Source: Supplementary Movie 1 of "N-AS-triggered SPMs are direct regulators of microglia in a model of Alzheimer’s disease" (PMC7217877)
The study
The authors examine N-acetyl sphingosine (N-AS), the acetylation of the enzyme COX2 and pro-resolving lipid mediators in neurons and microglia, and ask what these do in microglia in models of Alzheimer's disease. Amyloid β, N-AS and the 5-LOX inhibitor zileuton are the treatments used across this movie set.

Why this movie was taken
It is the untreated condition (no amyloid β, no N-AS) of a live-cell bead assay in six conditions. The cells are adult SV40-immortalized human microglia in a glass-bottom dish. Green is FITC beads, preopsonized in serum and added at 0.01% just before imaging; the cells carry no described fluorescent label and appear in grey, apparently transmitted light. Single panel, laser scanning confocal microscope with a live-cell chamber. Images were taken every 5 min, for 2 h according to the methods; no clock is printed, and how the file's 70 frames (some repeated) map onto that time is unsure. Scale bar 30 µm.

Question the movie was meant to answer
Do untreated microglia take up the beads, and if so, how many and when?

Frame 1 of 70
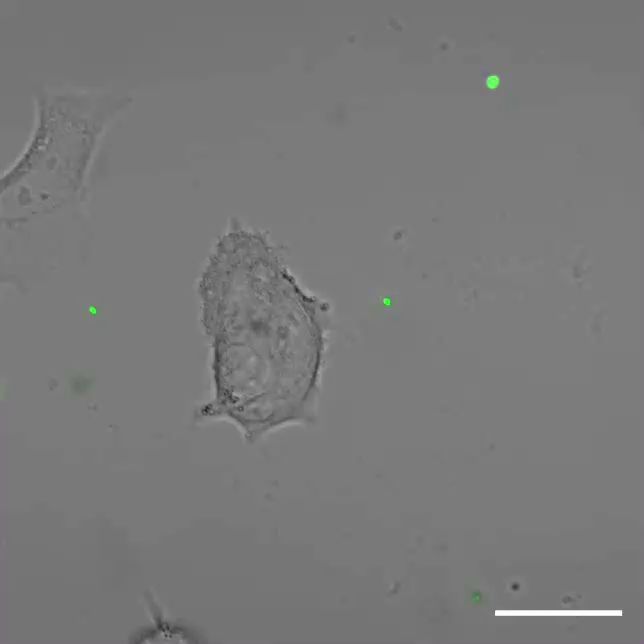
Microglia are the brain's resident phagocytes, and this assay asks how readily they capture particles when neither amyloid β nor N-AS is driving them. The serum coating probably leaves IgG and complement fragments on the FITC beads. In other phagocytes, Fcγ receptors and complement receptor 3 bind such ligands and trigger actin to push membrane around the particle, closing it into a phagosome that matures by fusing with lysosomes. The cell must first touch the bead, so at this low bead dose uptake depends on motility and chance encounters as well as on engulfment itself.

At the start, no bead is visibly attached to or inside a cell. The central microglia is spread over roughly 50 by 30 µm, and the nearest bright bead lies about 15 µm from its flank, beyond its visible protrusions. Fine, short projections fringe its upper end, while concave edges stretched between pointed corners at the other end suggest anchorage under tension. One of those corners holds dark granules, possibly vesicles or earlier debris, but they carry no FITC signal. Which end will lead cannot be told from one frame. Parts of two other cells lie at the margins, and the fainter beads are probably out of focus.

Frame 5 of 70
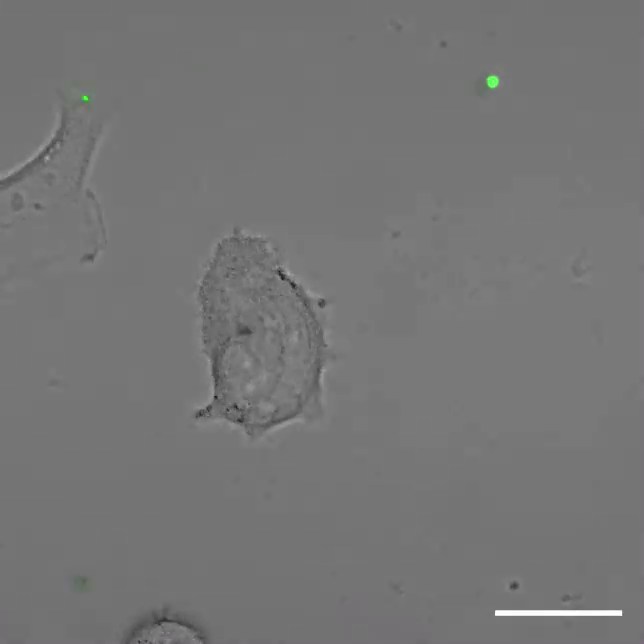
Beads and cells have not yet met around the central microglia, because most beads are still suspended and moving too fast for a slow cell to pursue. The two beads that flanked it are gone, others came near and vanished in turn, and none ended up on or in the cell; only the distant large bead stays put, probably stuck to the glass. Early encounters therefore seem to depend more on bead drift and settling than on the cell crawling, which refines my earlier emphasis on motility.

The central cell keeps its corners anchored and its outline almost unchanged, with only slight remodelling of its fringe. Its upper neighbour is more active: its arm narrows while a thin, curved fold appears at its flank, probably an actin-driven ruffle. A small bead now lies over that arm's tip. It could be bound to receptors there or merely passing above, so persistence is the test. The cell at the lower margin has lost its long, thin projection, probably by retraction.

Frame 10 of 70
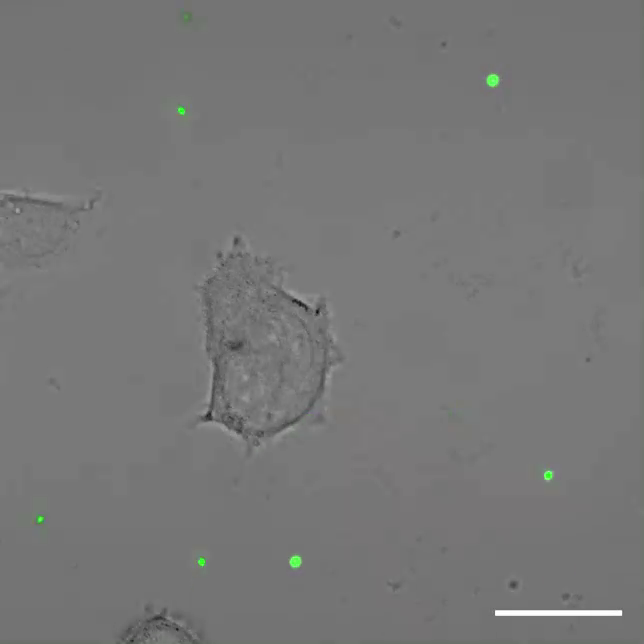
The untreated microglia keep remodelling their edges, but none has yet held a bead. The upper neighbour pulls in its arm: the arm first tapers to a point, then withdraws by roughly 20 µm in a single step between distinct images, leaving a straight edge drawn out to a thin corner. Such a fast collapse probably reflects release of adhesions at the tip followed by actomyosin contraction. The bead over that tip was gone before the arm withdrew, so it fails the persistence test and was probably passing above.

The central cell meets a bead at its lower flank, which is gone by the current frame, with no membrane cup visible; it either touched weakly or drifted over. The cell's upper end draws back a few micrometres, leaving spikes that may be retraction fibres, while its ruffled shoulder pulls taut to a new corner. More beads are now in focus, consistent with settling, but they keep shifting, so durable contact still seems to limit uptake.

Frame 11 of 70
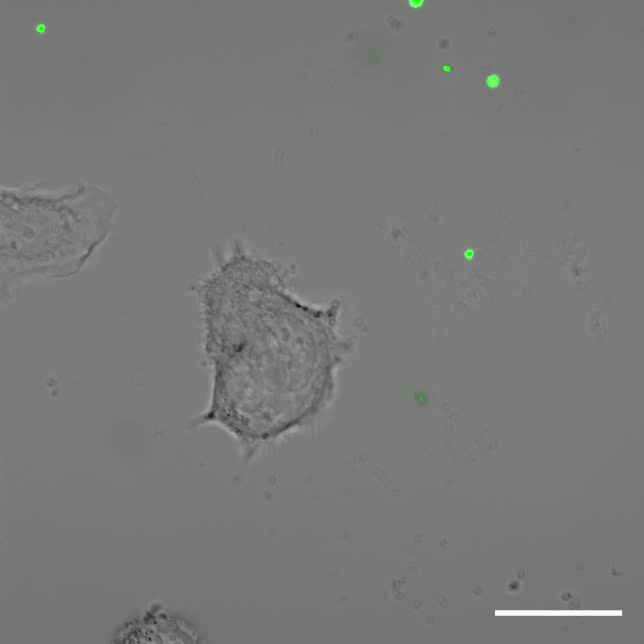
The upper neighbour switches from retraction to protrusion: the end that had just withdrawn its arm now shows a broad, thin sheet. Its rounded front lies about 4 µm beyond the tip of the thin corner and roughly 8 µm beyond the dense edge of the body. Faint texture already lay ahead of that edge in the previous distinct image, so spreading may have begun a little earlier and a focus change may make it look sudden. The sheet is smooth and nearly free of granules, as expected of a lamellipodium, which in other cells is pushed out by Rac- and Arp2/3-driven branched actin. The dark curved line along its lower side is probably a ruffle or fold where membrane has lifted off the glass. The earlier collapse therefore looks like one phase of a protrusion-retraction cycle, rather than the cell leaving this area.

The central microglia mainly stays anchored, while its shoulder corner reaches outward by about 4 µm. No bead touches either cell, so the new sheet is not a response to visible bead contact. Most beads have changed position again and only the stuck one remains, which weakens my suggestion that they were settling.

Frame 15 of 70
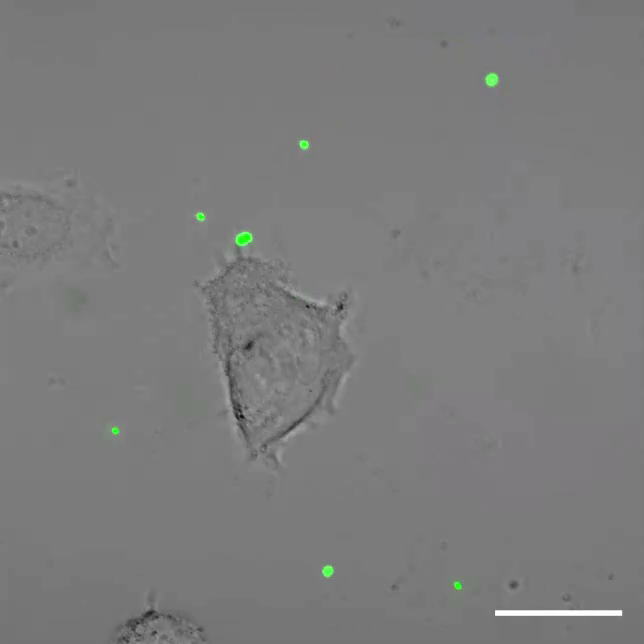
The central microglia lets go at one anchored corner while it extends elsewhere, so its adhesions are turning over even though the cell body has barely moved. The lower corner nearer its upper neighbour draws in by about 8-10 µm in one step between distinct images, and that end narrows to a point. This probably reflects adhesion release followed by actomyosin contraction, like the neighbour's earlier collapse. On the opposite flank, a thin margin spreads a few micrometres outward.

A FITC bead meets the cell's concave shoulder, but by the next distinct image no bead-sized signal remains there or inside the cell. Detachment or drift is likelier than uptake, although a bead carried out of the focal plane could also vanish. A bright pair, or one bead displaced during the scan, now lies at the tips of the upper spikes. These could be its first tether, but persistence must show that.

The neighbour's sheet stays extended while its fold fades, through flattening or a focus shift.

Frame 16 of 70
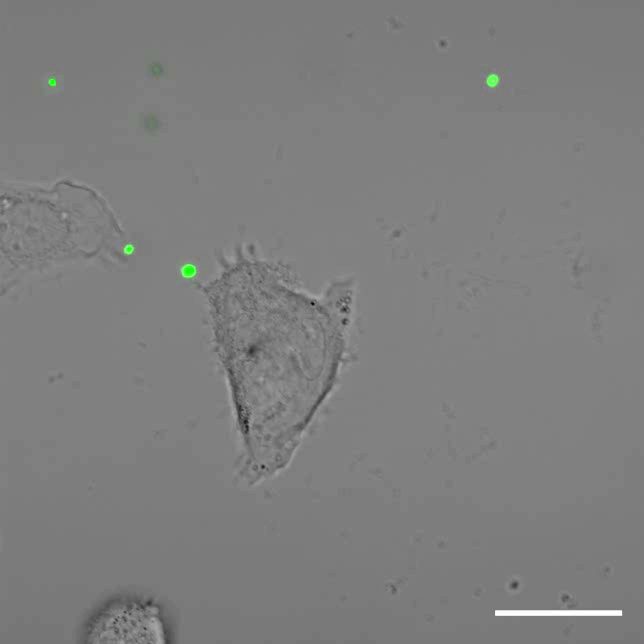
The central microglia re-extends the ends it had been pulling in, so its recent retraction was temporary, but it still holds no bead. Its lower tip, which had narrowed to a point, spreads into a broad lobe about 5 µm farther out, and its shoulder corner widens into a flap carrying dark granules. The thin margin on that flank draws back, so protrusion has probably shifted from the side to the corners.

The bright bead signal at the upper spikes is gone although the spikes remain, so it fails the persistence test. One bead now sits a few micrometres off the adjacent corner, perhaps the same one displaced, and another lies at the neighbour's leading corner; neither is visibly enclosed. The neighbour's sheet is sharply outlined again, which favours a focus shift for its earlier fading.

The cell at the lower margin becomes rounder, shifts sideways and loses its spike. Its dark surround suggests a thicker body, probably from partial detachment; early mitotic rounding is possible but not shown.

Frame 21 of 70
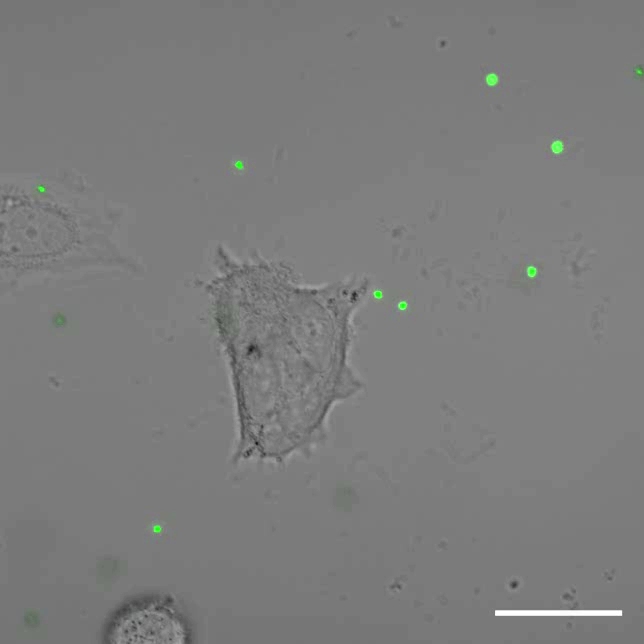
The untreated microglia explore in several directions at once, but contact with beads still does not become capture. The central cell draws its lower lobe back by about 6 µm into a blunt, spiky edge, then pushes its granule-bearing shoulder outward by a few micrometres and raises a new pointed protrusion on the same flank. At its upper end, a rounded loop about 7 µm across appears in one image and has collapsed to a spike in the next. It holds no bead, so it is probably a transient ruffle or bleb rather than a phagocytic cup.

Both beads near the leading corners have gone. In one distinct image the central cell meets two others at once: one overlaps the shoulder tip and a dimmer one lies on the lower flank. By the next, the flank bead has left no signal and two beads lie just off the shoulder; if one is the same bead, it was not held. The neighbour keeps its thin sheet but remodels it: the front folds, then becomes concave and is drawn out at one corner, and the rest is so faint that the sheet can pass for a narrow arm. A small bead now overlies its body, perhaps only resting above it. The dim signal over the central cell is diffuse, probably a bead out of focus. The lower cell stays rounded, with no furrow visible.

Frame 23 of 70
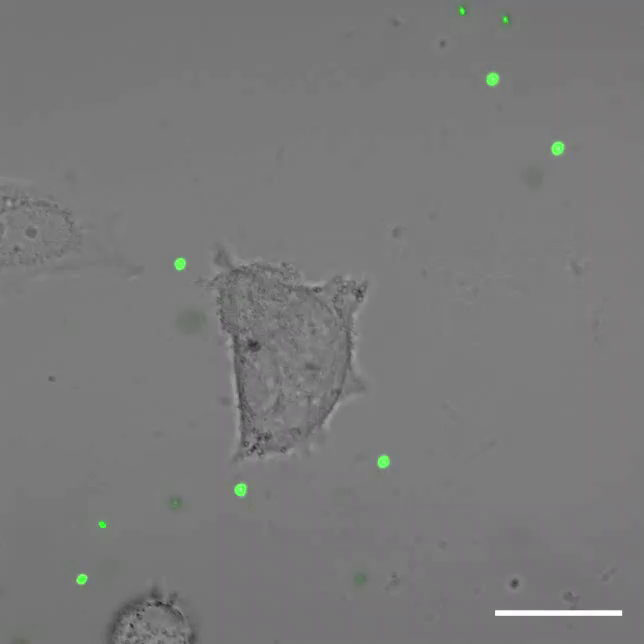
The untreated microglia still make bead contacts too brief for capture. The two beads beside the central cell's shoulder are gone, with no FITC signal inside the shoulder. The small bead over the neighbour's body has also gone, so it fails the persistence test. The diffuse signal over the central cell is no longer there, which fits a bead drifting above it. Three sharply focused beads now lie several micrometres from its body, but none is enclosed. Away from the cells, two large beads hold their positions, so some probably do stick to the glass.

The central cell stays anchored: its flank protrusion persists, and one upper spike broadens into a small flap. Round granules become more conspicuous in its shoulder and lower end. They could be endocytic vesicles or lipid droplets brought into view by trafficking or a focus shift, but they carry no FITC and do not show bead uptake. The lower cell remains rounded without a visible furrow.

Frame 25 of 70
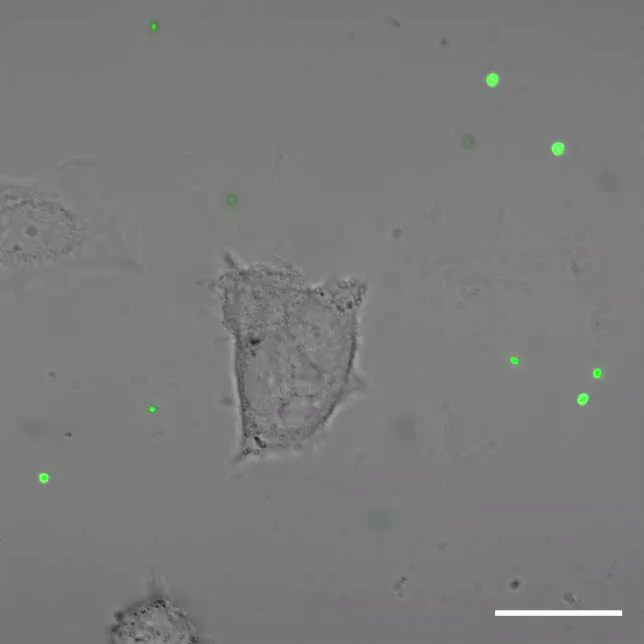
The central microglia moves its thicker body into the shoulder it had extended, so this protrusion appears to be consolidating rather than collapsing. The dark inner contour that lay behind the thin shoulder now sits a few micrometres farther out, almost against the flank's edge. Cytoplasm probably flowed into the flap as actomyosin pulled on its adhesions, although a focus shift could exaggerate the change. The upper flap narrows to a spike, and a smooth, curved outline about 9 µm across appears in the lower body. This could be a vacuole or membrane fold; it carries no FITC, so it is not evidence of bead uptake.

The neighbour fills out the thin sheet it had kept: the concave front between its two corners advances to a nearly straight edge, probably by branched-actin growth between points that stayed attached. A faint new fold also rises on the flank facing away from the central cell. The lower cell extends a fine spike but remains rounded. The three beads near the central cell are gone with none visible inside it; the closest sharp one is now about 20 µm away. The two large beads still hold their places, so uptake remains unobserved despite continuing membrane activity.

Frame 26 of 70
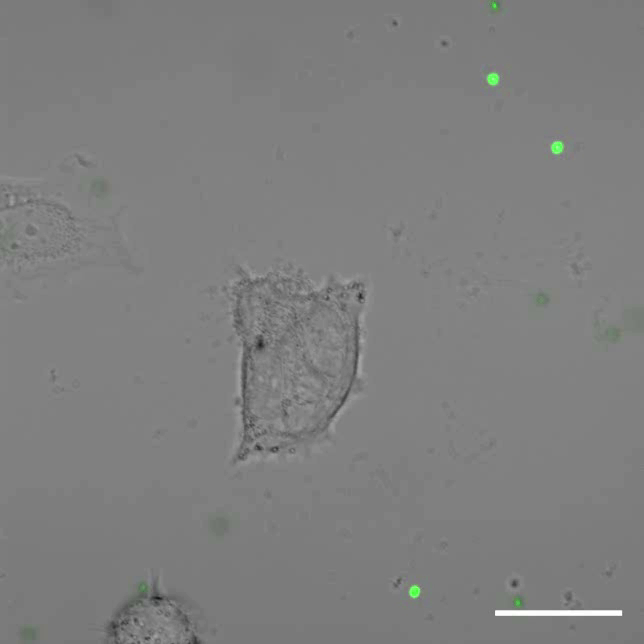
The central microglia gathers its body toward the flank it has been building, while its opposite side gives ground. Each step is small, but the steps add up: the cell's centre now lies about 9 µm from where it began, so consolidation is carrying it slowly across the glass. The side facing its upper neighbour draws in by about 2-3 µm, and its corner spike disappears into a fringe of finer spikes. The thick body also pulls back from the lower edge, leaving a thin, still-anchored margin lined with granules. Actomyosin contraction against persistent adhesions probably drives this. The small flank protrusion shrinks to a stub, and the curved outline in the lower body becomes less distinct, favouring a fold or focus effect over a stable vacuole.

The neighbour's sheet retracts partly into a concave front with a pointed corner. A diffuse FITC signal over its body is probably a bead out of focus. The rounded lower cell keeps its spike, and a dim bead now lies beside it, a possible first contact but not capture. Other loose beads have moved on again, while the two large ones stay put; no uptake is visible.

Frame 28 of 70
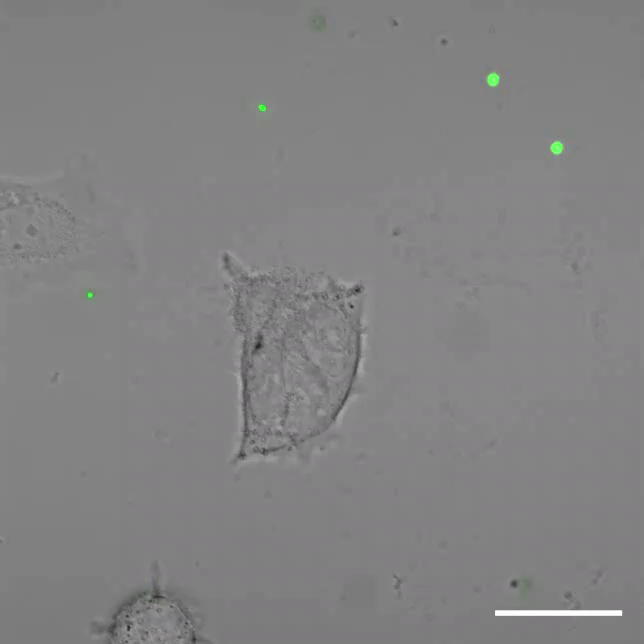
The central microglia returns to probing with its corners while its body refills the margin it had just vacated. A new finger-like protrusion, about 6 µm long, rises from the corner facing its upper neighbour, where only fine spikes had remained, and probably rests on local actin assembly. The opposite shoulder narrows to a compact dark tip. Along the lower edge, the thick contour moves out a few micrometres to the granule-lined margin, so that withdrawal was short-lived. Debris on the glass and the neighbour's sheet both look fainter, so a focus shift may exaggerate this change, and the sheet cannot be called retracted.

No contact has become capture. The diffuse FITC signal over the neighbour and the dim bead beside the lower cell's spike are both gone, failing the persistence test. A small sharp bead now lies several micrometres from the neighbour, but is not visibly attached. The rounded lower cell keeps its spike and shows a short lateral projection, with no furrow. The two large beads remain fixed, away from any cell.

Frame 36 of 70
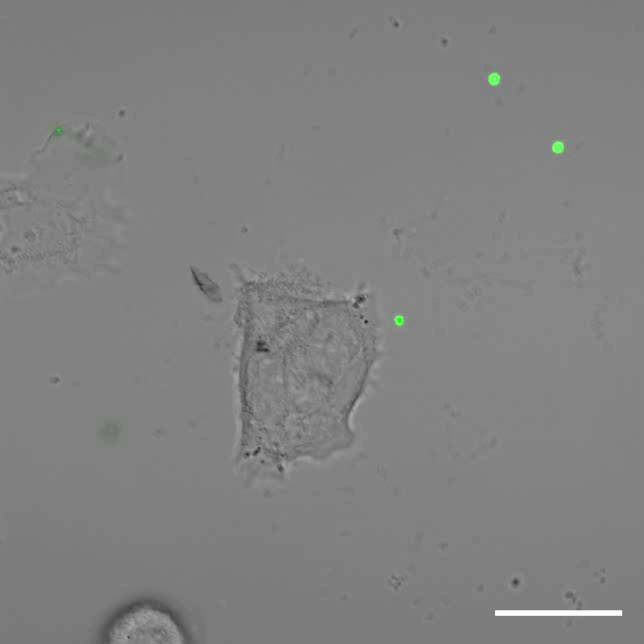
The central microglia builds a new leading margin along its lower flank, probably through actin-driven spreading. A thin skirt appears there first, then widens step by step into a lobe reaching roughly 8 µm past the old edge, with a concave, probably tensed edge above it. The finger on the opposite upper corner shrinks to a short spike, so protrusion moves again while the lower corner stays anchored.

A sharp bead touches the granule-bearing shoulder in one image. In the next, a bead lies about 6 µm beyond the margin; if it is the same one, it was not held. A diffuse FITC signal over the upper body also comes and goes, consistent with a bead passing out of focus.

The neighbour raises a rounded, thin outline about 20 µm across, growing from a small fold. A sharp bead lies at the end of that fold in one image and is gone in the next, so this contact fails; a dim bead now lies on the rim, a possible tether, but enclosure is not shown.

The lower cell drops its spikes between two consecutive images, then turns from granular to smooth inside a thick, dark surround. Losing its last projections together makes rounding for mitosis likelier than before, though no furrow is visible and detachment could look alike.

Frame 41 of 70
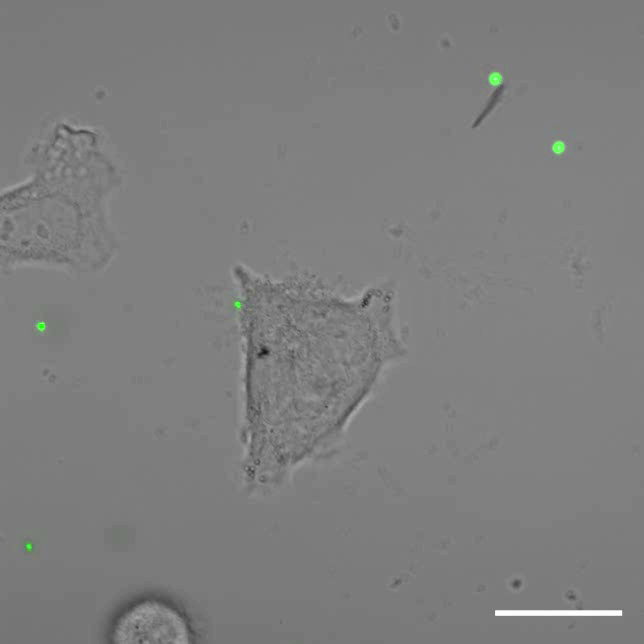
The central microglia gives up the lobe it had just built and reinvests in its granule-bearing shoulder. The lobe first turns jagged, then draws in by about 4 µm, leaving a taut, straight edge, probably as its young adhesions failed under actomyosin tension. The shoulder meanwhile fans into a thin, pointed sheet, reaching about 6 µm outward.

This shoulder makes its longest association with a bead so far. A bead that had lain just off it touches the widening margin in one distinct image, only about 3 µm from its previous position, so the same bead may have lingered here for three images in a row, whereas loose beads usually shift by tens of micrometres between images. By the next it is gone, with no FITC inside. A brief, weak tether or slow drift would explain this better than uptake. A small bead now lies at the opposite upper edge, contact unproven.

The neighbour turns its smooth, rounded outline into a folded front packed with bubble-like compartments. Ruffles closing into macropinosomes could explain this, though blebs or membrane folds remain possible. The dim bead on its rim is gone and none of the compartments carries FITC, so the possible tether fails. The lower cell remains rounded, without a furrow.

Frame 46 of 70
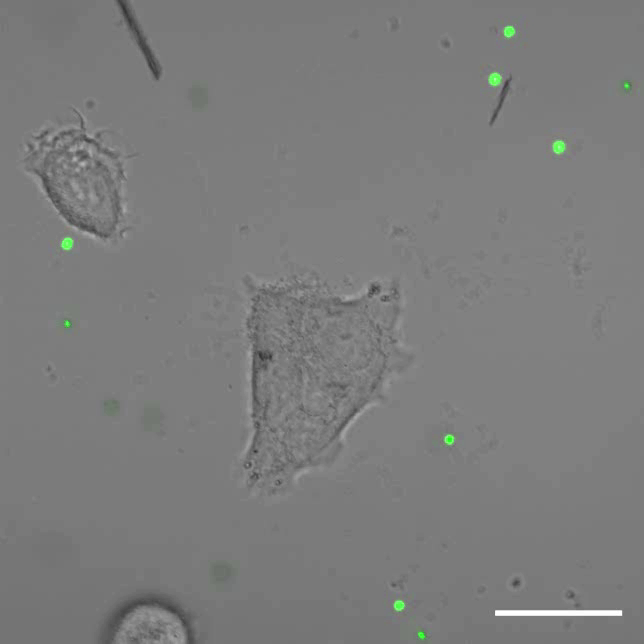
The upper neighbour turns repeated protrusion into real movement by releasing its rear. It first raises spikes and large curved ruffles at its front. Then, in one step between distinct images, the rear that had stretched out of view pulls in, and the body shifts roughly 10 µm toward the ruffles. The cell is now a compact oval with a thick, dark outline and fine spikes, probably after rear adhesions failed under actomyosin contraction; detachment without lasting migration remains possible. Its bubble-like compartments become fewer and brighter, sit farther from the margin and lack FITC, which leans toward macropinosomes over blebs. A large bead now lies just off its withdrawn edge, not enclosed.

The central microglia loses the bead at its upper edge with no FITC inside, so that contact fails too. Its thick body moves a few micrometres into the fanned shoulder while the opposite side gives a little ground, again consolidating a protrusion. More beads are now in focus, but uptake remains unobserved. The rounded lower cell shows no furrow.

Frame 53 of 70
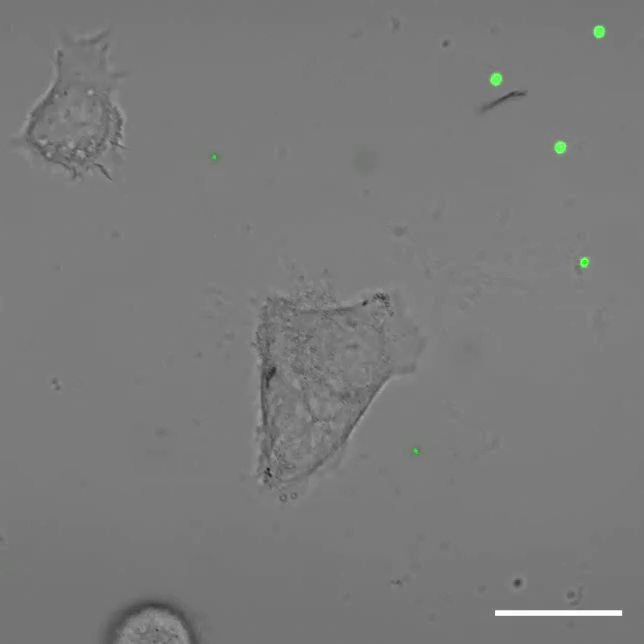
The upper neighbour now truly crawls, which settles the doubt over whether its earlier rear release was mere detachment. It first tapers at the rear. In the next distinct image that tail is drawn in and the body rounded, while a thin sheet flanked by spikes spreads in front, and the sheet then lengthens. The body moves roughly 15 µm away from the central microglia, probably through actin-driven protrusion coupled to myosin-driven rear retraction. Its compartments become large, round and bright, then smaller ones gather toward the rear. This fits macropinosomes that fuse and later shrink, as macropinosomes do in macrophages by losing ions and water (PMC9630563), though a focus change could contribute.

A thin spike from this front reaches a small particle that carries no FITC. In the next image a curled ruffle about 4 µm across lies nearby, and then neither can be made out. The cell may have pulled the particle in, but enclosure is not shown.

The central microglia widens its shoulder into a thin sheet as its opposite side gives up about 2 µm and its lower flank straightens. Its centre advances about 3-4 µm in the shoulder's direction, so its stronger polarity goes with slow crawling.

The large bead near the neighbour is gone with no FITC inside, and no bead touches the central cell, so greater motility has not brought bead uptake. The lower cell remains rounded without a furrow.

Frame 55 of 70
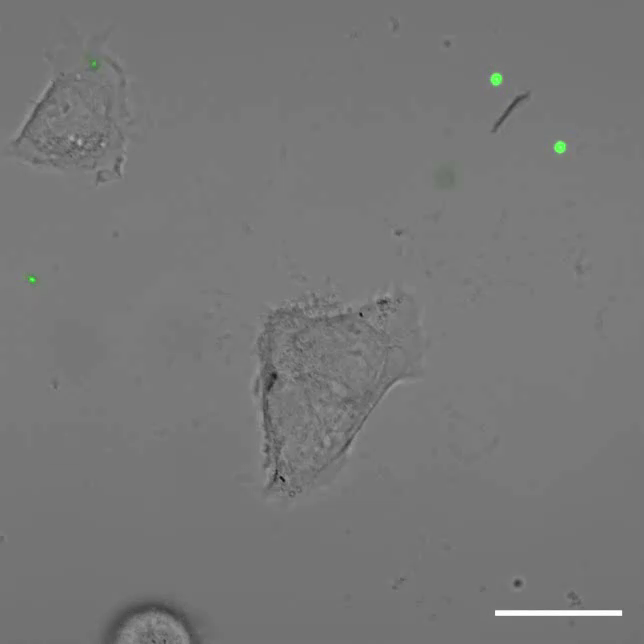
The upper neighbour pauses its forward crawl and respreads, so its motility looks episodic. Its thick, dark outline thins as the body flattens, one rear corner stretches into an anchored point, and a thin margin with a folded flap opens along the flank facing the central microglia. The front sheet and its spikes become fainter, either from partial withdrawal or a focus shift. Its bright compartments are now smaller and clustered at the rear, in keeping with shrinking macropinosomes.

A small FITC bead now lies where the front sheet meets the body. This is a plausible site for receptor capture, but no cup surrounds it and it could be passing above.

The central microglia smooths its shoulder sheet into a broader front, and the edge beneath curves into a tensed concave arc, suggesting that the sheet's new corner is adhering and bearing load. The bead below its shoulder has gone, with no FITC inside. The lower cell remains rounded.

